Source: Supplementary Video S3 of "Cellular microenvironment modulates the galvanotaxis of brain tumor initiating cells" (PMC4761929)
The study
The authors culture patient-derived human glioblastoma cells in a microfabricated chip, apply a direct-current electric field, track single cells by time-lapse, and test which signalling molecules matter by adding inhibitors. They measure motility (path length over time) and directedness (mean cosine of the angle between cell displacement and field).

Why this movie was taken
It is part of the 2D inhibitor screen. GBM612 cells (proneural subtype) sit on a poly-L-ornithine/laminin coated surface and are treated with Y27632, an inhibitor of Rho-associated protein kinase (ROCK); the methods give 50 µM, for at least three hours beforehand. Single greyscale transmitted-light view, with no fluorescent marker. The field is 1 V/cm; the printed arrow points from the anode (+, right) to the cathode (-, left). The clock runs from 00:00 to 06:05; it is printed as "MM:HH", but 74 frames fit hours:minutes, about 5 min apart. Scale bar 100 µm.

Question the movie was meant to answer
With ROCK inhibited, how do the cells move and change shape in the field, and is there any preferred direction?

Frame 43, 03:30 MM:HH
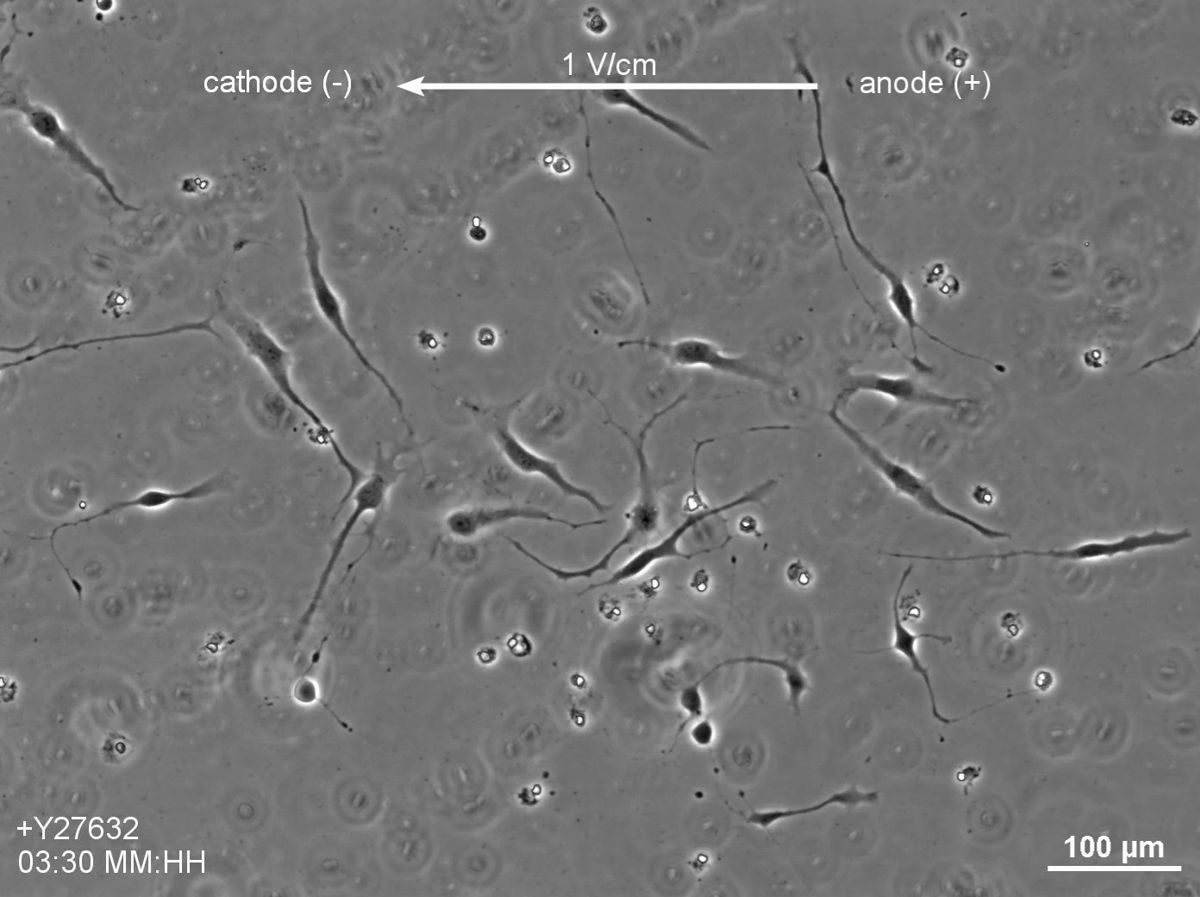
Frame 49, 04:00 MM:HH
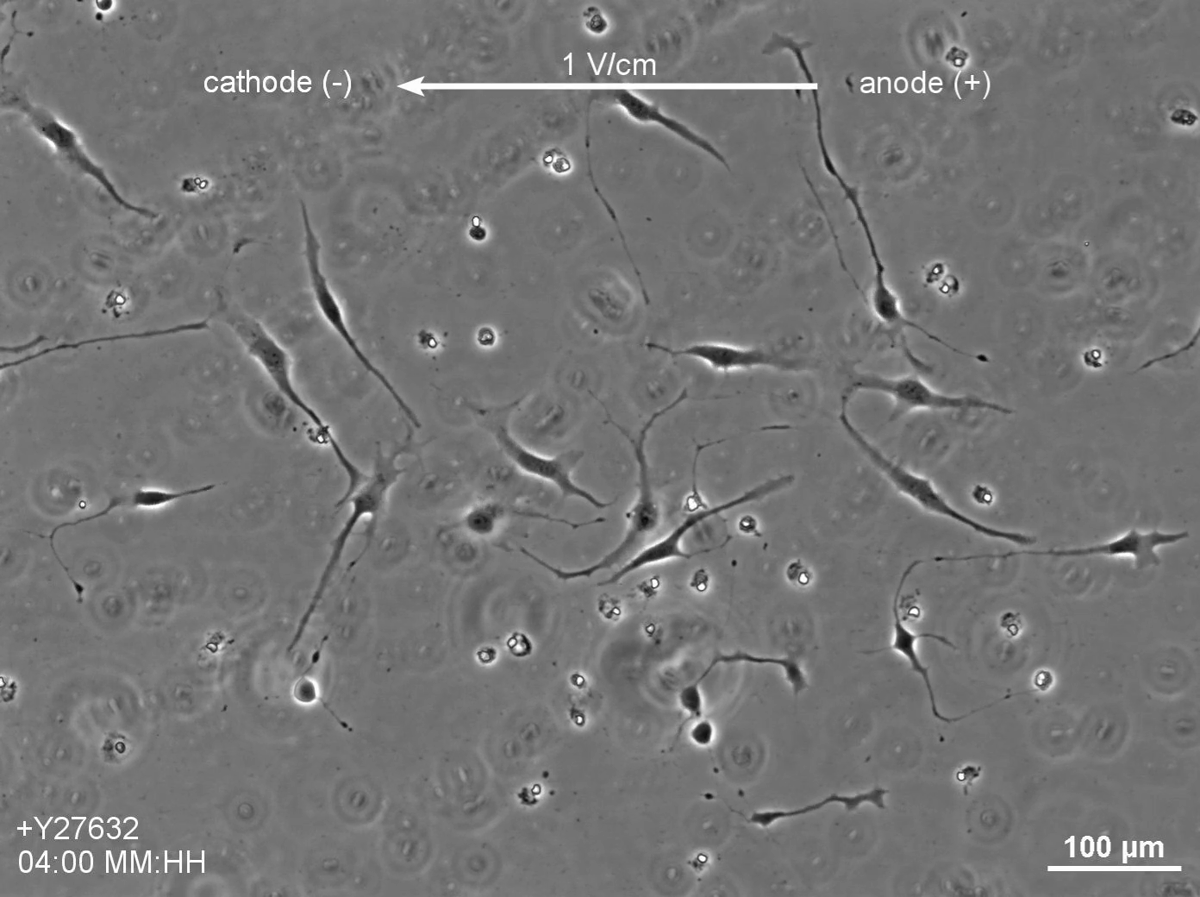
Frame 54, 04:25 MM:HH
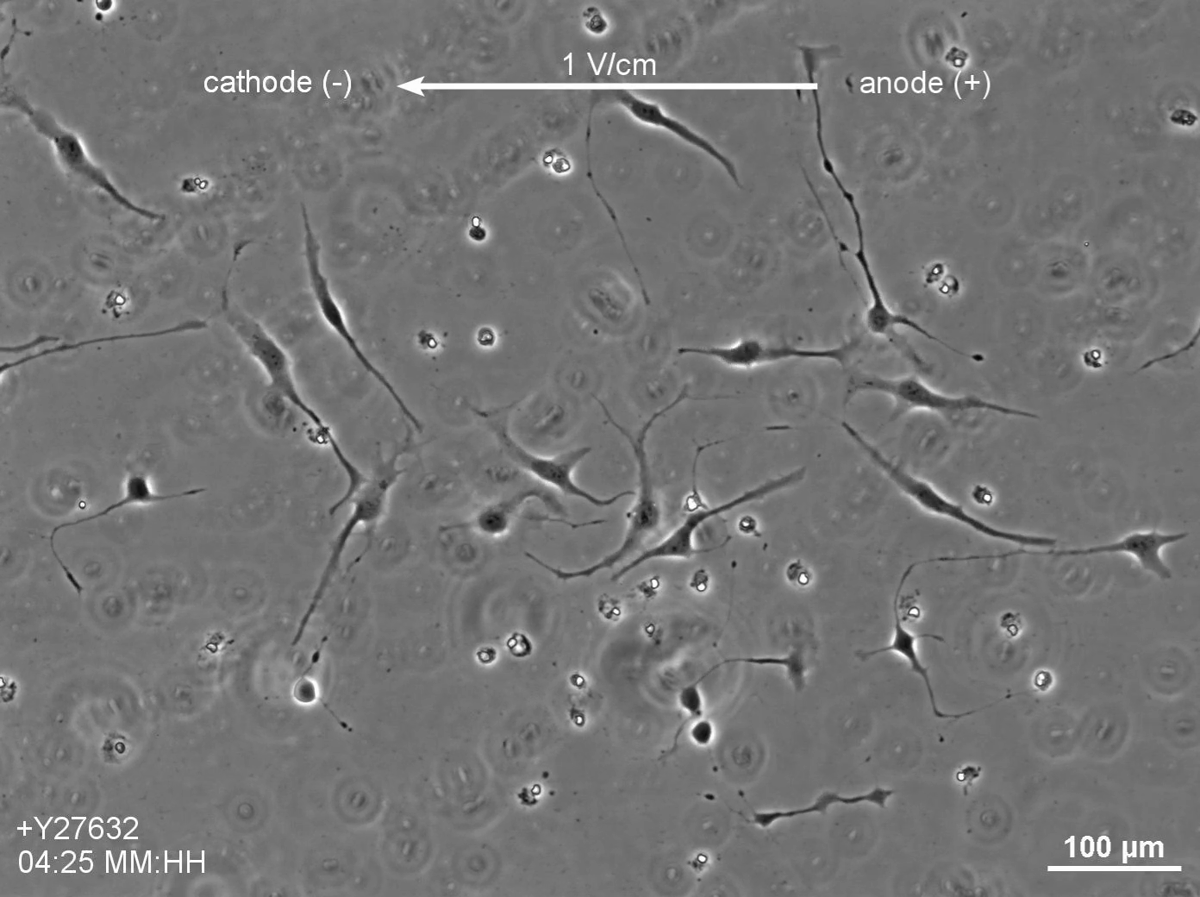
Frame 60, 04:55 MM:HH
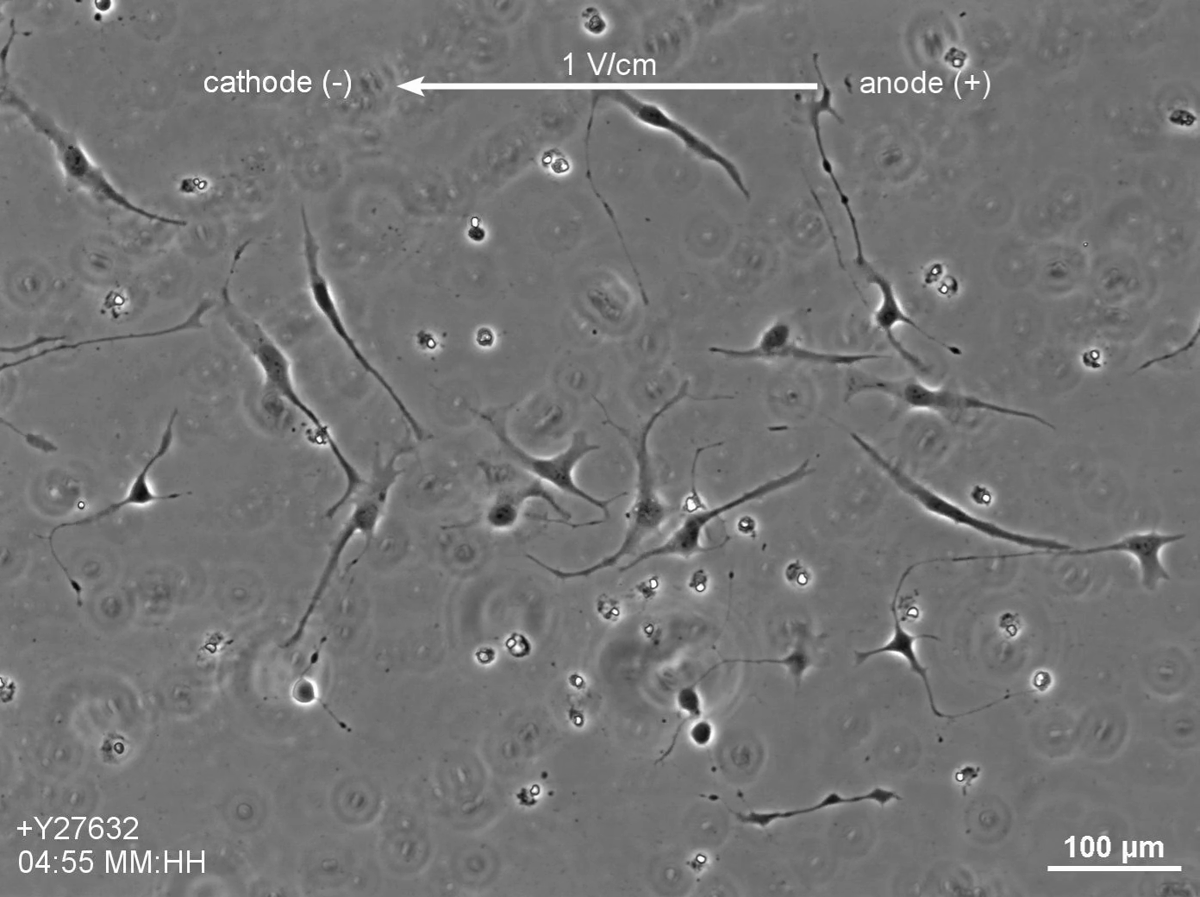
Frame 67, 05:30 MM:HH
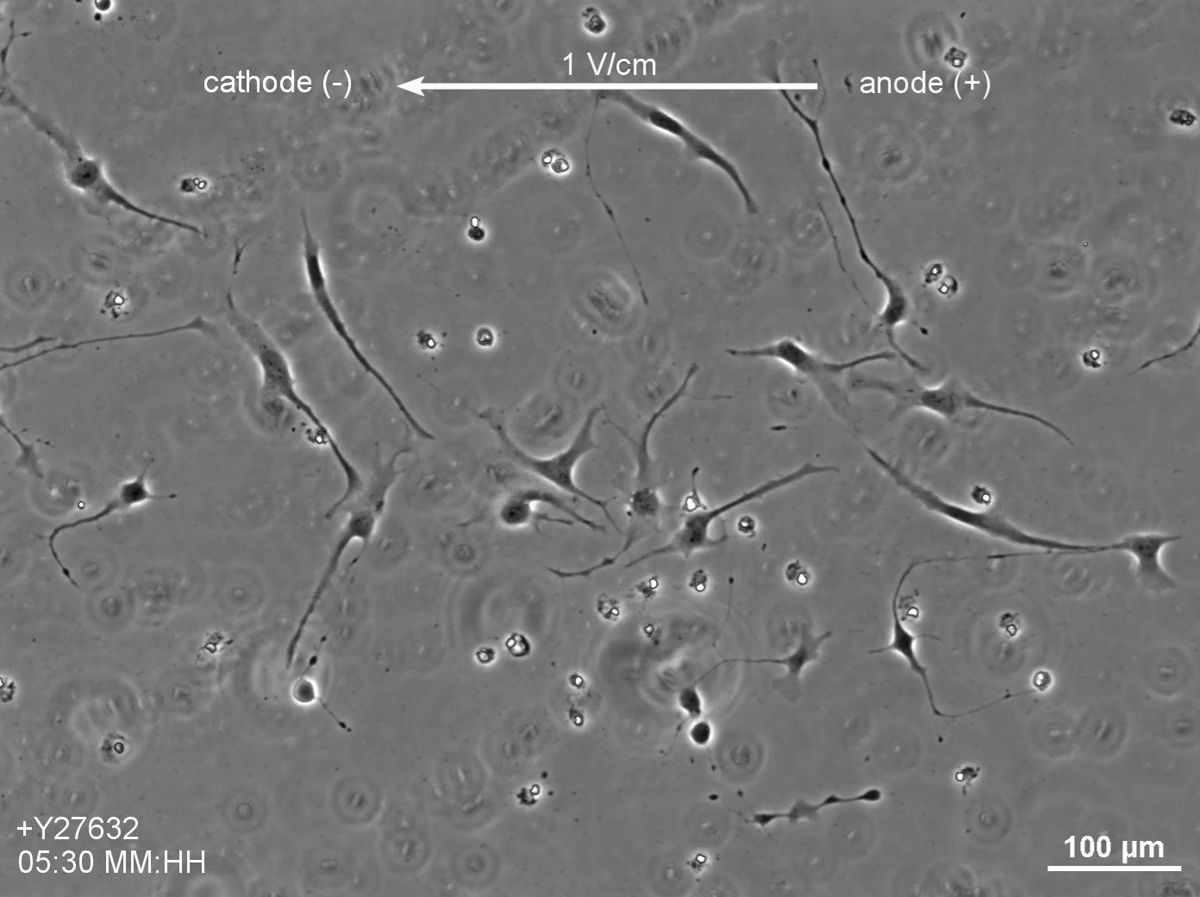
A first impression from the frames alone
A thin process breaks: the outer piece stays as an isolated rod while the inner stump shortens. Seen: a long arched process keeps its shape for hours. Between about 03:30 and 04:20 its outer arm thins, and a short dark rod is left isolated on the substrate. The rod stays in place to 06:05 while the stump on the bright body's side shortens step by step until almost nothing stands above that body. The notes discuss retraction and tethers but not a process dividing in two. Inference: with ROCK inhibited, a firmly anchored outer segment may be abandoned rather than released, so severing would be a second way to lose a process. The owner of the process is uncertain, and a sub-resolution thread may still join the two parts.

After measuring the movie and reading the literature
Thin cell process splits, leaving a shrinking rod
In one event in one movie of glioblastoma cells given a ROCK blocker, a side process thinned until its thread could no longer be seen; the outer end stayed on the dish and shrank to a third of its length, and the inner part was pulled back 45 to 60 minutes later.

This is one event in one movie. What is seen is a process losing its visible connection; that its membrane was cut, why it happened, and whether ROCK or the field matters are untested. No label exists and no drug-free count could be made.

From the first frame a thin beaded process arches from a bright body towards the anode. By 01:25-01:45 part of it is a fine thread between thicker parts. Against parallel control paths the thread is strong at 02:55-03:15, weak at 03:45-04:00, marginal at 04:05-04:20 and within one SD of background after that. The other thread test disagrees: with endpoints fixed, a trace of about two grey levels stays darker than all controls to 04:55. Its path begins on the dark stump tip, which may explain it, but this was not settled.

Two corrections to the first reading matter. The rod stays in place but shortens from 33 to 11 µm, mainly from its inner end, beginning before the thread is lost. Its integrated darkness is roughly steady from then on, yet it varied widely earlier, so constant mass is not claimed. The stump does not shrink from 03:30: it lengthens slightly, stays near 51 µm to 05:00, then is withdrawn within about an hour with a dark bulb at its tip. The rod does not react. Loss of the thread thus comes 45-60 minutes before withdrawal.

The owner is probably the spindle cell below. The arch meets the bright body, and a loop from that body joins the cell's process; from about 02:25 the cell grows a thicker anodal process on a shorter course, and the loop disappears. The bright body hides the join, so this is inference.

The count does not favour a ROCK link. Of four other movies, one, with the PI3K inhibitor, has a piece separating from a rounding cell; none was noticed in the untreated, ERK-inhibitor or neural progenitor movies, but automatic counts were unselective and viewing partial. ROCK inhibition or loss is reported to lower migrasome number, and fragmentation by failed rear detachment has been tied to ROCK activation.

In the passages and figures examined, the source paper uses the movie only for motility and directedness; Figs 1 and 5, on device and 3D work, were not opened. Broken retraction fibres and remnants are known. What is left as new is the order of events in one larger fragment. Membrane labelling, and fragment counts with and without Y27632, would test it.

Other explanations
1. Still joined by a sub-resolution thread (about 25%). For: a check, below all controls to frame 60; a check always slightly below the mean. Against: a check within 1 SD from frame 54; the rod's inner end moves away from the stump, and the stump then withdraws fully without moving the rod.
2. Outer arm belonged to another cell, such as the large spindle up and to the right (about 15%). For: its outer end points there and a faint line continues beyond the rod (dip about 2-3 grey levels, at most 2 SD). Against: one unbroken beaded line at frame 1; the rod does not follow that cell.
3. Degeneration of a sick process (about 20%, not exclusive). For: beading from frame 1, dead bodies nearby. Against: the presumed owner keeps extending and moving.
4. Migrasome or retraction-fibre swelling (a matter of naming). For: beads on a thin fibre left on the substrate. Against: 11-33 µm long, versus 0.5-3 µm for migrasomes and 50-250 nm for retractosomes; no marker.
5. Pre-existing debris (under 3%): the rod forms by gradual condensation of a visible segment.
6. Focus or compression artefact (under 2%): neighbours are stable.

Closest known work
Nearest: PMC11473597 (passages opened), review: retraction fibres break into bead-on-string retractosomes (50-250 nm); migrasomes (about 2 µm) are left on the substrate. Same: beads on a thin fibre, breakage, remnants. Differs: here a longer process piece, 33 shrinking to 11 µm. Left as new: only the order of events in one larger fragment.
PMC7400516 (opened): ROCK inhibitor SAR407899 or ROCK1 knockdown REDUCES migrasomes in NRK cells, retraction fibres not significantly reduced; ROCK1 knockdown lowers traction. This speaks against assuming that ROCK inhibition promotes remnants.
PMC7842960 (passages opened): deficient rear detachment fragments endothelial cells, with stress fibres through RhoA/ROCK ACTIVATION. Opposite ROCK state.
PMC10826056 (passages opened): U87MG and LN229 glioblastoma cells leave retraction fibres and migrasomes. Same tumour type; no parting of a long process in the passages seen.
Searches in checks gave no match among titles and abstracts; that is weak evidence of absence.

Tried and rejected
- Automatic counts of isolated objects in five movies: recover the rod but also mark debris, out-of-focus rings and thin parts of live processes; new persistent objects at the end were 16 (S3), 11 (S1), 11 (S4), 7 (S5), 3 (S2), mostly not fragments. Not used as rates.
- Viewing of candidates: selected only; some rows small, not all S2, S4 and S5 candidates shown.
- Threshold component for the stump: failed, cut by the bright halo; replaced by arc tracing.
- Dip test beyond the rod: inconclusive, neighbour's halo.
- Rod moving anodally as a galvanotactic fragment: rejected; only its inner end moves.
- Conservation of material: only about constant from frame 34; the wider window varied before that.

